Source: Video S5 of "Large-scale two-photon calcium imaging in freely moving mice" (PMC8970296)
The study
The authors build a miniature two-photon (2P) microscope, carried on a mouse's head, and use it to image neuronal calcium activity in several brain regions during free behaviour.

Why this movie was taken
To compare 2P with one-photon (1P) excitation in densely labelled tissue, using one modified miniscope that takes either a 920 nm pulsed (2P) or a 488 nm continuous (1P) laser, with the same field of view and frame rate. The tissue is medial entorhinal cortex (MEC), imaged through a prism in a transgenic mouse (Camk2a-tTA; tetO-GCaMP6s) with the calcium sensor GCaMP6s in excitatory neurons (brighter when calcium rises). The mouse foraged in an 80-cm box. Left: 2P. Middle: raw 1P. Right: the 1P data as ΔF/F per pixel, 2×2 binned and Gaussian filtered. Left and middle show the same field but were recorded on different days (1P four days before 2P), so events are not simultaneous between modes. Played at 5× speed with a 5-frame running average; clock in seconds, 0.276 to 117.162 s. No scale bar.

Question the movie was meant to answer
What cell structure and calcium activity can be seen in the same field under each excitation mode?

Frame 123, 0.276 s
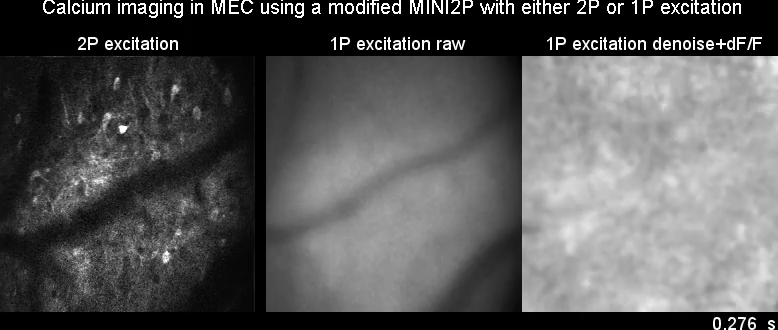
The tissue is medial entorhinal cortex, where excitatory neurons help track the animal's position; in other work these include grid and head-direction cells. As the mouse forages, neurons that fire should admit calcium through voltage-gated channels. GCaMP6s binds that calcium and brightens within a fraction of a second, then fades over roughly a second or more, so each transient outlasts the spikes behind it. Because the transgene labels many excitatory cells, their dendrites and axons form a glowing neuropil around the somata. The experiment asks whether single-cell signals can be separated from that background.

Under 2P, which excites only a thin focal layer, scattered somata and thin, roughly parallel processes, probably dendrites, stand out above a grainy neuropil that is densest beside the vessel. Two somata, one on each side of the vessel, are especially bright. They may be active, but one frame cannot exclude high resting calcium or strong expression. The vessel is dark because blood carries no sensor and absorbs light.

Under 1P, neurons above and below focus also fluoresce, so the same tissue becomes a smooth haze in which vessels survive but somata do not. Its ΔF/F shows broad mottling and a few small bright patches, none yet identifiable as a cell.

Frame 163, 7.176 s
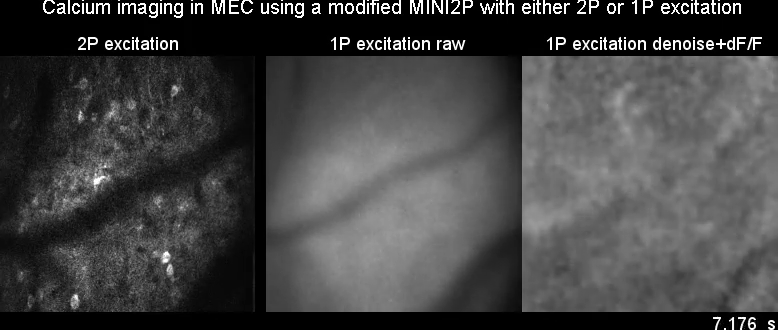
Different excitatory neurons are firing at different times, each calcium rise lasting seconds. Under 2P, the very bright soma above the vessel fades from its first-frame peak and is lost in the neuropil by about 5 s. The one below the vessel dims, then flares again near 6.5 s while a close neighbour brightens more slowly, so both were probably carrying spike-driven calcium; this answers the earlier doubt about strong expression. Other somata light up meanwhile beside the vessel and at the field's edge, while the vessel stays put, so a focus shift is unlikely to explain it. Such turn-taking would fit spatially tuned cells in a moving mouse, though no position data are shown here.

Under 1P, recorded on another day, raw tissue loses about 9% of its light over this interval and ΔF/F falls with it. Compact ΔF/F patches glow beside the vessel from about 1 to 3 s and far above it from about 3.5 to 6 s, probably blurred neurons or small groups. The field-wide change could be summed neuropil calcium, blood-volume change, motion or light delivery; a varying dark band along the corner vessel favours blood or motion there.

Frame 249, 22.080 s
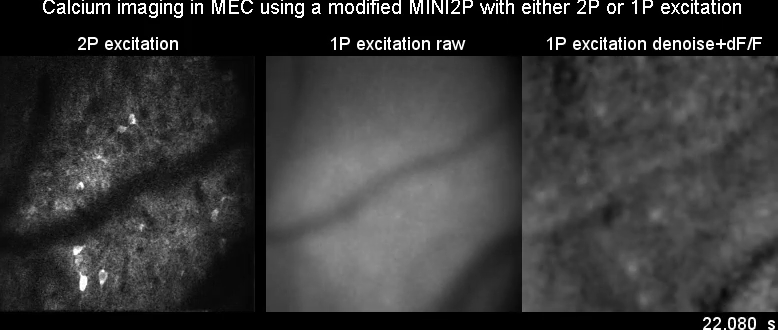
Calcium activity keeps passing from one small group of MEC neurons to another. Under 2P, a soma just below the vessel peaks near 9.2 s. The neuropil then brightens across the field by about a tenth near 11 s, with processes glowing on both sides of the vessel, probably because many axons and dendrites carry calcium at once. A cluster above the vessel flares together by 12.4 s and largely fades by 14.4 s, consistent with GCaMP6s decay once firing slows. Few cells are bright at 17 s. By 19.6 s thin processes glow, probably dendrites carrying back-propagated spikes or local calcium entry. At 22 s, three somata light up below the vessel, one as a ring, as expected when the sensor is excluded from the nucleus. Neighbours flaring together may share inputs or tuning, though this cannot be tested here.

In the separate 1P recording, compact ΔF/F spots appear near 12.4 s, and some return at the same places at 22 s. They are probably neurons or tight groups, but still blurred. The central vessel now darkens too while overall brightness swings, strengthening the case for a blood-volume or motion contribution.

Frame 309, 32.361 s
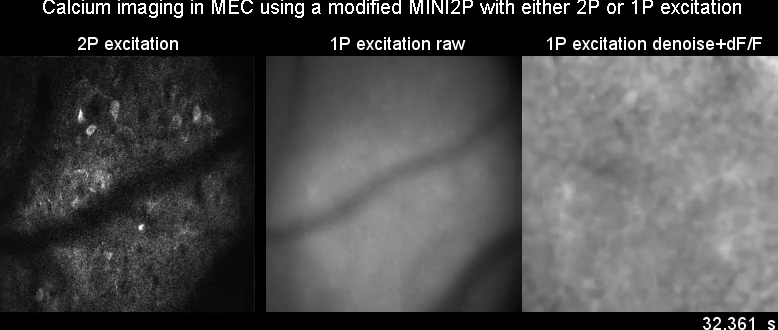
Calcium activity moves across the MEC network, with a lull between two bouts. Under 2P, the group below the vessel stays bright past 23.8 s and mostly fades by 27.3 s; its members dim at different rates, suggesting their firing stopped at different times. Two somata above the vessel flare near 25.5 s and fade within about 2 s. Few cells are bright at 28.9 s. By 30.6 s thin processes glow again, alongside somata near the vessel and one farther away. At 32.4 s a set of neurons well above the vessel is active, several as nuclear-excluded rings. Turnover of spatially tuned cells is a plausible cause, though untested here.

In the separate 1P recording, two compact spots, one on each side of the central vessel, persist from 22 to about 25.5 s, probably blurred neurons or small groups. The whole ΔF/F field then dips near 27 s and rebounds by 32.4 s. Raw tissue follows it, losing about 14% of its light and then regaining it, so the swing is a real change in collected light and not a product of normalisation. Because it reaches far beyond the vessels, tissue-wide blood absorption, summed neuropil calcium, or a change in focus or light delivery could each contribute.

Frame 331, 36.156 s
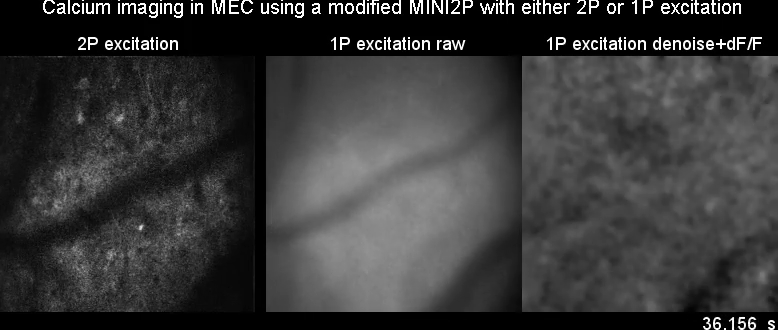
Calcium activity passes again between MEC neurons as one ensemble quiets and others fire briefly. Under 2P, the set well above the vessel mostly fades by 34.5 s, its members at different rates. A ring-shaped soma nearer the vessel peaks near 33.7 s and loses about half its signal within a second or so, consistent with a short burst followed by calcium clearance. Several somata below the vessel brighten by 35.1 s and largely fade by 36.2 s, while one compact soma there stays bright, so it may be firing steadily or have high resting calcium. The neuropil also dims by about a sixth near 34.5 s, and the light over the vessel and that steady soma dip and partly recover with it. Such a shared drop is more likely a brief change in focus or light than network-wide calcium loss, and it exaggerates the fading.

In the separate 1P recording, compact ΔF/F spots appear in turn at three places, lasting about 2 s, probably blurred neurons or small groups. The whole field peaks near 34.5 s, then drops sharply by 36.2 s as raw tissue loses about 9%. The drop is strongest along the corner vessel, which favours vessel motion or blood-volume change there, although falling neuropil calcium could add to it.

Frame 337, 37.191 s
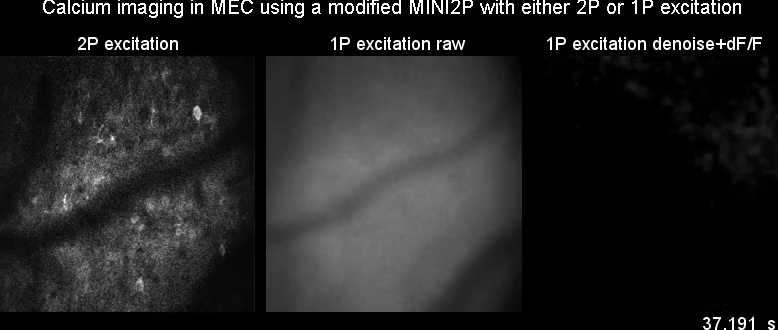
A new MEC ensemble switches on in under a second as the previous one quiets. Under 2P, neurons just above the vessel brighten first, around 36.5 to 36.8 s. A soma farther above it then flares strongly by 37.2 s, as do one well below the vessel and a cluster of small bright points, perhaps dendrite segments. This staggered onset suggests spike-driven calcium entry in separate cells. The compact soma below the vessel now fades, so persistently high resting calcium is less likely than a prolonged burst that has ended.

In the separate 1P recording, raw tissue loses about 16% of its light in this second, most below the vessel where it had been brightest, and ΔF/F goes black almost everywhere, lasting longest far above the vessel. A loss this fast is probably more than blood volume alone can explain, which weakens my vascular reading at 36.156 s. The vessels barely shift, so sideways motion is not enough either; changed light delivery, focus or a synchronous fall in neuropil calcium remain possible. The black ΔF/F does not mean neurons are silent: a compact patch below the central vessel still stands about 3 to 4% above its surroundings in the raw tissue.

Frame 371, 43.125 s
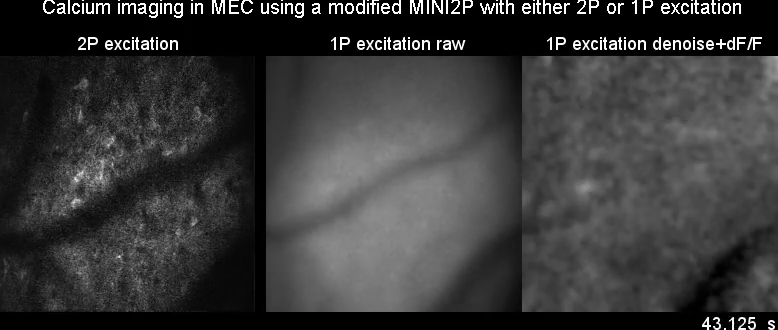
The MEC ensemble recruits more neurons, peaks, then quiets within about 3 s. Under 2P, the soma well below the vessel is brightest near 38.2 s. By 39.3 s several separate somata above the vessel are bright, led by one just beside it. That cell peaks near 40 s and has lost half its signal by 41.7 s, while the neuron farther above stays bright for over 4 s, probably through repeated spiking that keeps refilling GCaMP6s. A close pair below the vessel lights near 40 s, then another soma there from 41.4 to 42.1 s. Nearly all fade by 43.1 s, leaving glowing neuropil.

In the separate 1P recording, raw tissue is dimmest near 39.4 s, about a third below its 34.8 s peak, and recovers mainly after 41.5 s, so bleaching cannot explain the loss. The central vessel loses contrast and does not widen, which argues against extra blood as the main cause; blood-related changes in GFP fluorescence at locomotion onset are near 1% in mouse visual cortex, with similar size in widefield imaging (PMC12119086). Light delivery, focus or neuropil calcium fits better. A compact patch below the vessel stays about 3% above its surroundings to about 41 s, so local calcium was probably hidden in the black ΔF/F. A blurred spot, perhaps neuronal, is visible when ΔF/F returns by 43.1 s.

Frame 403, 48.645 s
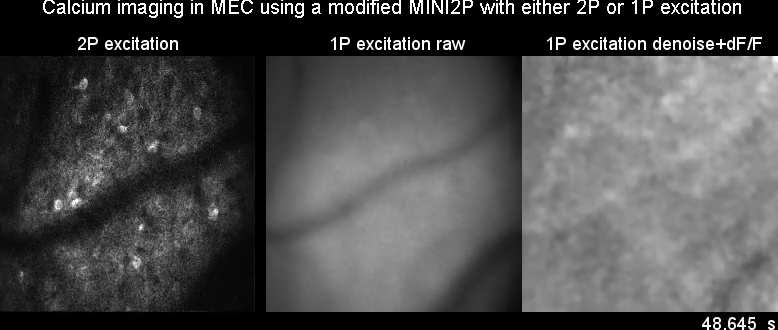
The MEC network leaves its lull as several neurons fire in overlapping bouts, followed by wider recruitment. Under 2P, a ring-shaped soma far along above the vessel brightens by 44.1 s, and an adjacent neuron joins by 44.4 s. The first is dim by 45.8 s, and the second peaks near 45.1 s and dims by 46.5 s. A soma below the vessel flares by 45.9 s and stays bright beyond 47.5 s, while a cell close above the vessel and another much farther away join it by 46.9 s. Thin processes glow intermittently, perhaps dendrites. By 48.6 s these three cells are dimmer but still visible, and more somata are active on both sides. The differing durations probably reflect brief versus prolonged spiking, because one sensor reports all these cells.

In the separate 1P recording, one ΔF/F spot persists from about 44.9 s, then a brighter neighbour flares at 46.9 to 47.5 s, suggesting adjacent neurons or groups active in turn. Both fade by 48.6 s as the field brightens. The corner vessel's band lightens, darkens and lightens again, consistent with changing blood volume or motion.

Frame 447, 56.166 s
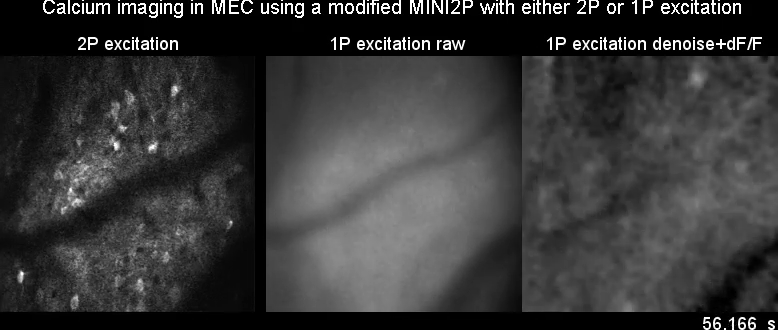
A dense cluster of MEC neurons beside the vessel carries the activity, then hands over to cells farther above it. Under 2P, one of its neurons and a stubby process brighten by 49.6 s. By 52.4 to 53.8 s several somata and connecting processes glow together, probably spike-driven calcium in somata and dendrites. The cluster fades from 55.1 s as somata farther above the vessel brighten, most still active at 56.2 s. One soma between them stays bright for over 4 s, probably through repeated spiking, and other cells fire in turn below the vessel.

In the separate 1P recording, compact spots also switch: one at 49.6 s, three by 51.1 s, a short row by 52.4 s, then a more distant spot from 55.1 s. They outlast opposite swings of the whole field, supporting local neuronal calcium, though each may blend several cells. The field reverses about every 1 to 2.5 s, yet the image barely shifts, so sideways motion explains little of it; focus, light delivery or summed neuropil calcium are likelier. The central vessel looks wider and its edge darkens briefly at 52.4 s, a local change that could be vascular.

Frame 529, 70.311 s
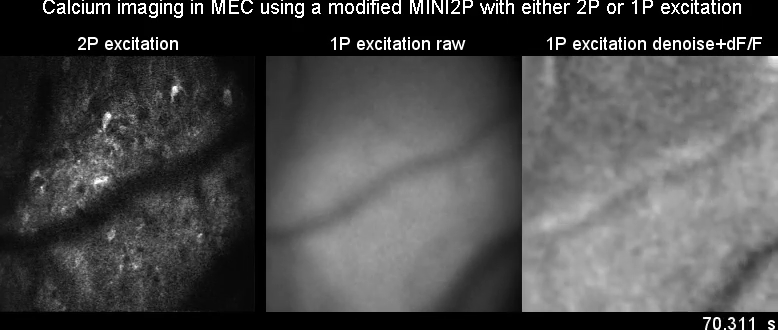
MEC activity keeps rotating among neurons, and some cells fire again after pausing. Under 2P, the ensemble farther above the vessel has largely faded by 58.7 s, while somata close beside the vessel stay bright to about 60.7 s. By 63.4 s a tight group farther above flares, as does one soma beyond it. That distant cell, bright at 56 s and dim in between, stays visible to 70.3 s, so it has probably resumed spiking rather than kept residual calcium. Two somata just below the vessel are bright at 67.9 s but gone by 70.3 s, when an elongated soma with a process glows above.

In the separate 1P recording, a compact spot above the vessel at 58.7 s is probably neuronal. ΔF/F is black from about 59 s to 67.5 s apart from a faint return near 61 s, as raw tissue loses about a fifth of its light; both recover by 70.3 s. The dip is nearly uniform and the vessels dim no more than the tissue, so extra blood is unlikely to be the main cause; light delivery, focus or neuropil calcium remain. A bright rim on one side of the central vessel with a dark one opposite shows that the image has also shifted sideways, by a small fraction of a soma's width.

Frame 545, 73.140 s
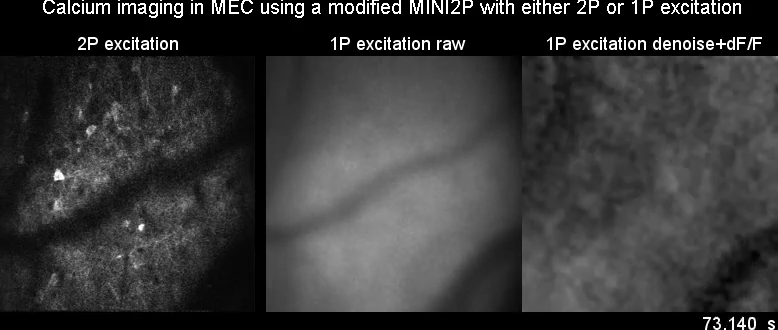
MEC activity passes to another set of neurons within about 3 s. Under 2P, a soma well below the vessel flares by 71.0 s, stays bright at 71.8 s, dims by 72.5 s and is gone by 73.1 s, consistent with a short burst followed by calcium clearance and GCaMP6s unbinding. The elongated soma above fades over the same period, and a close pair beside the vessel follows after 72.5 s. A triangular soma, perhaps a pyramidal cell, appears as an outline at 72.5 s and is the brightest cell at 73.1 s, when its neighbour and a ring-shaped cell farther above are also active. Two somata below the vessel light up with thin processes, perhaps dendrites. The distant cell fades but remains visible.

In the separate 1P recording, no ΔF/F spot persists convincingly. The central vessel's paired rims vanish by 71.8 s as the image moves back to its usual place, which ends a displacement that had lasted throughout the dip. The corner vessel's dark band remains and the field dims. That band may therefore have another cause, such as vessel widening, though uneven motion is possible.

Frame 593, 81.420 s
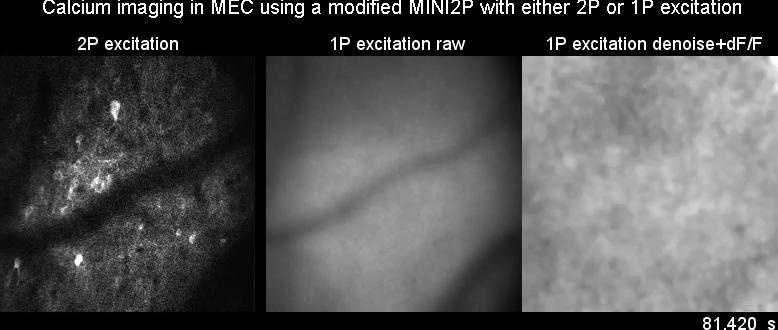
The active MEC ensemble turns over again, ending in a dense group beside the vessel. Under 2P, the triangular soma holds its calcium until about 74.5 s, then fades by 77.3 s. A compact soma below the vessel lasts longer, fading by 78.2 s and brightening again near 79.6 s, while one farther below flares at 75.8 s, dims, and is bright again at 81.4 s, so each probably fired two bursts. A soma just above the vessel flares at 78.6 s. It is joined by an adjacent cell at 80 s, then by more somata and fine processes, probably dendrites. A pair below the vessel peaks around 80 s, and an elongated soma far above flares by 81.4 s after weaker signal near 75.8 s.

In the separate 1P recording, raw tissue loses about 14% of its light by 76.9 s and ΔF/F goes nearly dark, deepest on the side away from the corner vessel, then recovers by 78.6 s. This unevenness argues against a uniform laser-power drop alone; focus, regional blood volume or neuropil calcium remain possible. One compact spot is clear from about 78.6 to 80 s, suggesting blurred neuronal activity, before the whole field brightens over it.

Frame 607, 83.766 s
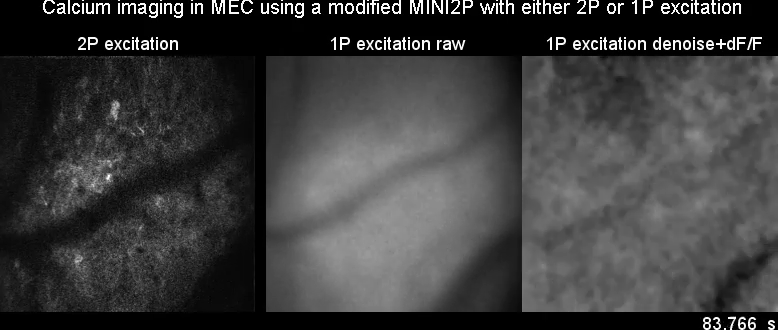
The dense MEC group beside the vessel quiets over about 2 s without an equally large ensemble replacing it. Under 2P, its somata and fine processes dim together from about 82 s, leaving one small bright soma close to the vessel by 83.8 s. The soma farther below the vessel holds its signal to 82 s, then becomes faint by 83.4 s, as expected when spiking slows, calcium is cleared and GCaMP6s unbinds. The elongated soma far above dims more slowly, so it probably fired longer. Neuropil falls by about a tenth over the same 2 s, and light over the vessel falls too, so a small change in focus or light may add to the fading. A thin curved process near the elongated soma lights from about 82 s and persists, perhaps a dendrite, though its parent cell is unclear.

In the separate 1P recording, the central vessel gains a bright rim with a dark one opposite at 82 s, lost by 82.8 s, again favouring brief sideways displacement. ΔF/F then dims, with both vessels darkest relative to nearby tissue, so blood-volume change or further movement may contribute. A faint patch above the central vessel persists, but is too diffuse to assign to a neuron.

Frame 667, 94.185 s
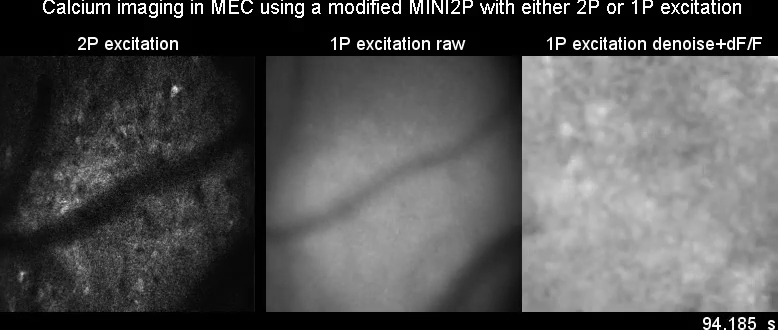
MEC neurons fire in two bouts separated by a lull, and some cells are active again within seconds. Under 2P, the elongated soma far above the vessel and the soma farther below it, both dim at 83.8 s, are very bright at 85.5 to 87.3 s, so new spiking has probably reloaded GCaMP6s with calcium. The neuropil peaks with them near 86.5 s. Both cells fade by 89.0 s as nuclear-excluded rings light above the vessel. Few cells are bright at 90.7 s, when the whole field is also about a fifth dimmer, so a change in focus or light may deepen this lull. A group beside the vessel flares by 92.5 s, and a lower soma last bright at 85.5 s lights again. By 94.2 s this group has faded, leaving mainly an isolated soma farther above and another at the field's edge.

In the separate 1P recording, ΔF/F dips by 87.3 s, then becomes very bright by 94.2 s as raw tissue gains about 14%, so more light is truly being collected. A compact spot at 89.0 s has a counterpart nearby at 92.5 s, and two appear elsewhere by 94.2 s, probably blurred neurons. The corner vessel's dark band disappears by 89.0 s while the field is still dim, so vessel and tissue signals partly separate.

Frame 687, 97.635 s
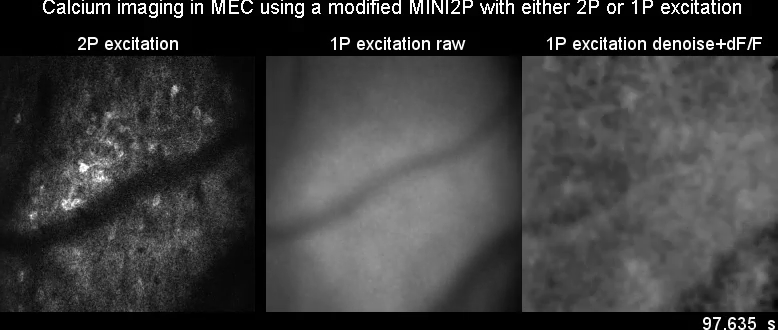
MEC activity passes from a few scattered neurons to a dense local group within about 3 s. Under 2P, a compact soma above the vessel and another well below it brighten by 94.5 s, joined by a second lower cell at 95.2 s. The lower cells dim by 96.5 s, when a soma just below the vessel flares for about a second, probably a short burst. Meanwhile the group beside the vessel builds from 95.2 s, and by 97.6 s several somata glow among fine processes, probably dendrites. This group was also active near 92.5 s, so its cells may share inputs. The isolated soma farther above stays bright, peaking near 96 s before it begins to dim, which suggests prolonged firing.

In the separate 1P recording, one compact ΔF/F spot holds its place from 94.5 to 97.2 s while the surrounding field dims, brightens and dims again. That independence supports local neuronal calcium, though possibly from several blurred cells. The corner vessel's dark band returns from 95.8 s and deepens as the field falls, so blood-volume change or motion again probably contributes.

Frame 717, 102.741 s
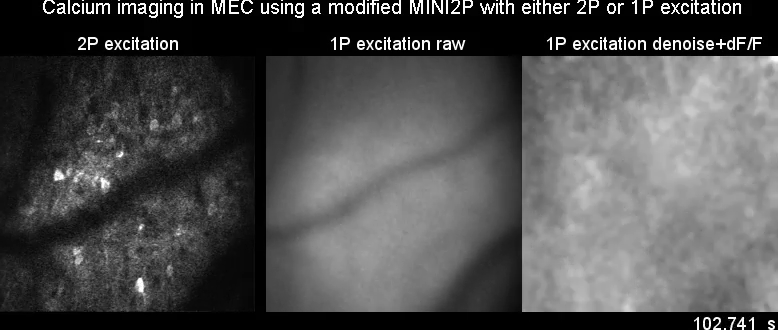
The dense MEC group beside the vessel changes membership while separate neurons fire on both sides. Under 2P, a soma farther above the vessel brightens by 98.7 s. One below the vessel flares strongly by 99.4 s, holds to 101.0 s and is dim by 102.1 s, consistent with a prolonged burst, then calcium clearance and GCaMP6s unbinding. The group's earlier members dim, then a triangular soma in the same position as the one active near 73 s lights by 102.1 s and further somata beside the vessel flare by 102.7 s, so the same patch of tissue is now carried by other cells. Two somata farther below also light between 101.0 and 102.1 s; one soon dims while the other stays bright, so these cells probably stopped firing at different times.

In the separate 1P recording, ΔF/F dims at 99.4 to 100.0 s, then climbs to a bright field by 102.7 s as the corner vessel's dark band disappears. Raw tissue gains about 16% over the same rise, so light collection itself recovers; focus, light delivery, neuropil calcium or haemoglobin absorption could contribute. A compact spot above the central vessel at 98.7 s may be neuronal, but elongated patches follow that vessel's course while the image is slightly displaced, so they more likely reflect movement.

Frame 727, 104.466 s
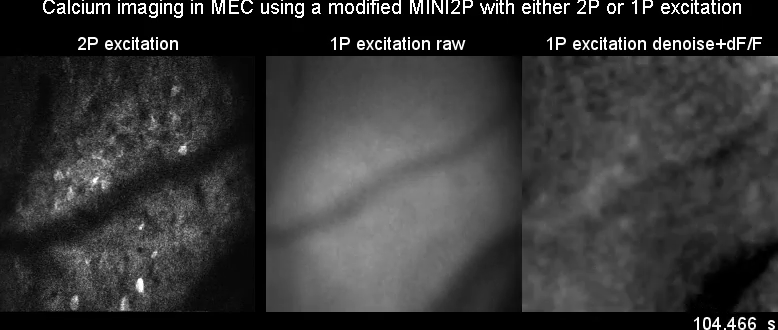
Calcium activity in MEC shifts from the group beside the vessel to a few scattered neurons, while one cell holds its signal throughout. Under 2P, two neighbouring somata above the vessel flare together near 103.1 s and dim by 104.1 s, suggesting a brief shared burst. Another soma hugging the vessel then brightens by 104.1 s. Below the vessel, two cells at the field's edge light from 103.5 s, while an earlier close pair fades. The group beside the vessel dims unevenly by 104.5 s. The bright soma well below it barely changes, so repeated spiking has probably kept GCaMP6s loaded, although one prolonged transient cannot be excluded.

In the separate 1P recording, ΔF/F stays bright to 103.5 s, then falls sharply by 104.5 s as raw tissue loses about 10% of its light. The corner vessel's dark edge widens into a broad band and the central vessel darkens too. This localisation favours vessel displacement or changing blood absorption near the vessels over falling neuronal calcium alone, though the loss reaches the whole field. Faint compact patches appear just above the central vessel from 104.1 s and may be blurred neurons.

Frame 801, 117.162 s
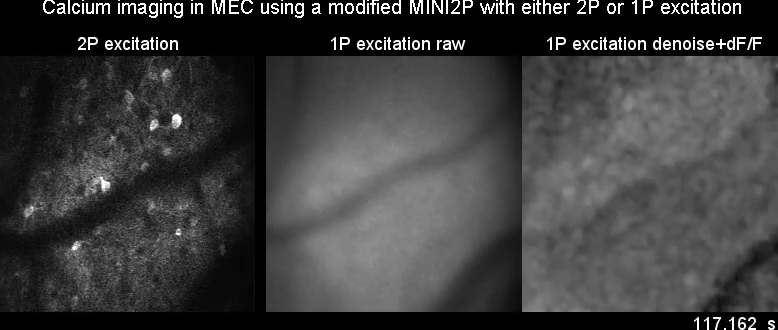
MEC activity turns over repeatedly to the end of the recording, with each ensemble lasting about 2 to 4 s. Under 2P, the prolonged signal well below the vessel weakens by 106.5 s and is gone by 109.0 s, so that cell's firing probably stopped. Somata hugging both sides of the vessel flare by 109.0 s, stay bright at 111.0 s and fade by 113.1 s, as one soma far above and two below take over. A neuron above the vessel lights by 115.2 s and is brightest at 117.2 s, with a neighbour and cells near the vessel now active.

In the separate 1P recording, ΔF/F is nearly dark at 105.5 s and still dim at 106.5 s, with raw tissue about a tenth below its 104.5 s level. Two compact spots above the vessel persist through this dip, and the brighter reaches about 5% above its surroundings in the raw tissue, so they are probably blurred neurons. ΔF/F recovers, dips again near 113 s and brightens by 115.2 s, and raw tissue follows each swing. Light delivery, focus, blood or field-wide neuropil calcium could drive them; in striatum of freely moving mice, 1P neuropil signals are synchronous across the field and follow collective spiking (PMC6338468). Individual somata are resolved under 2P, whereas 1P leaves neuronal signals mixed with field-wide change.

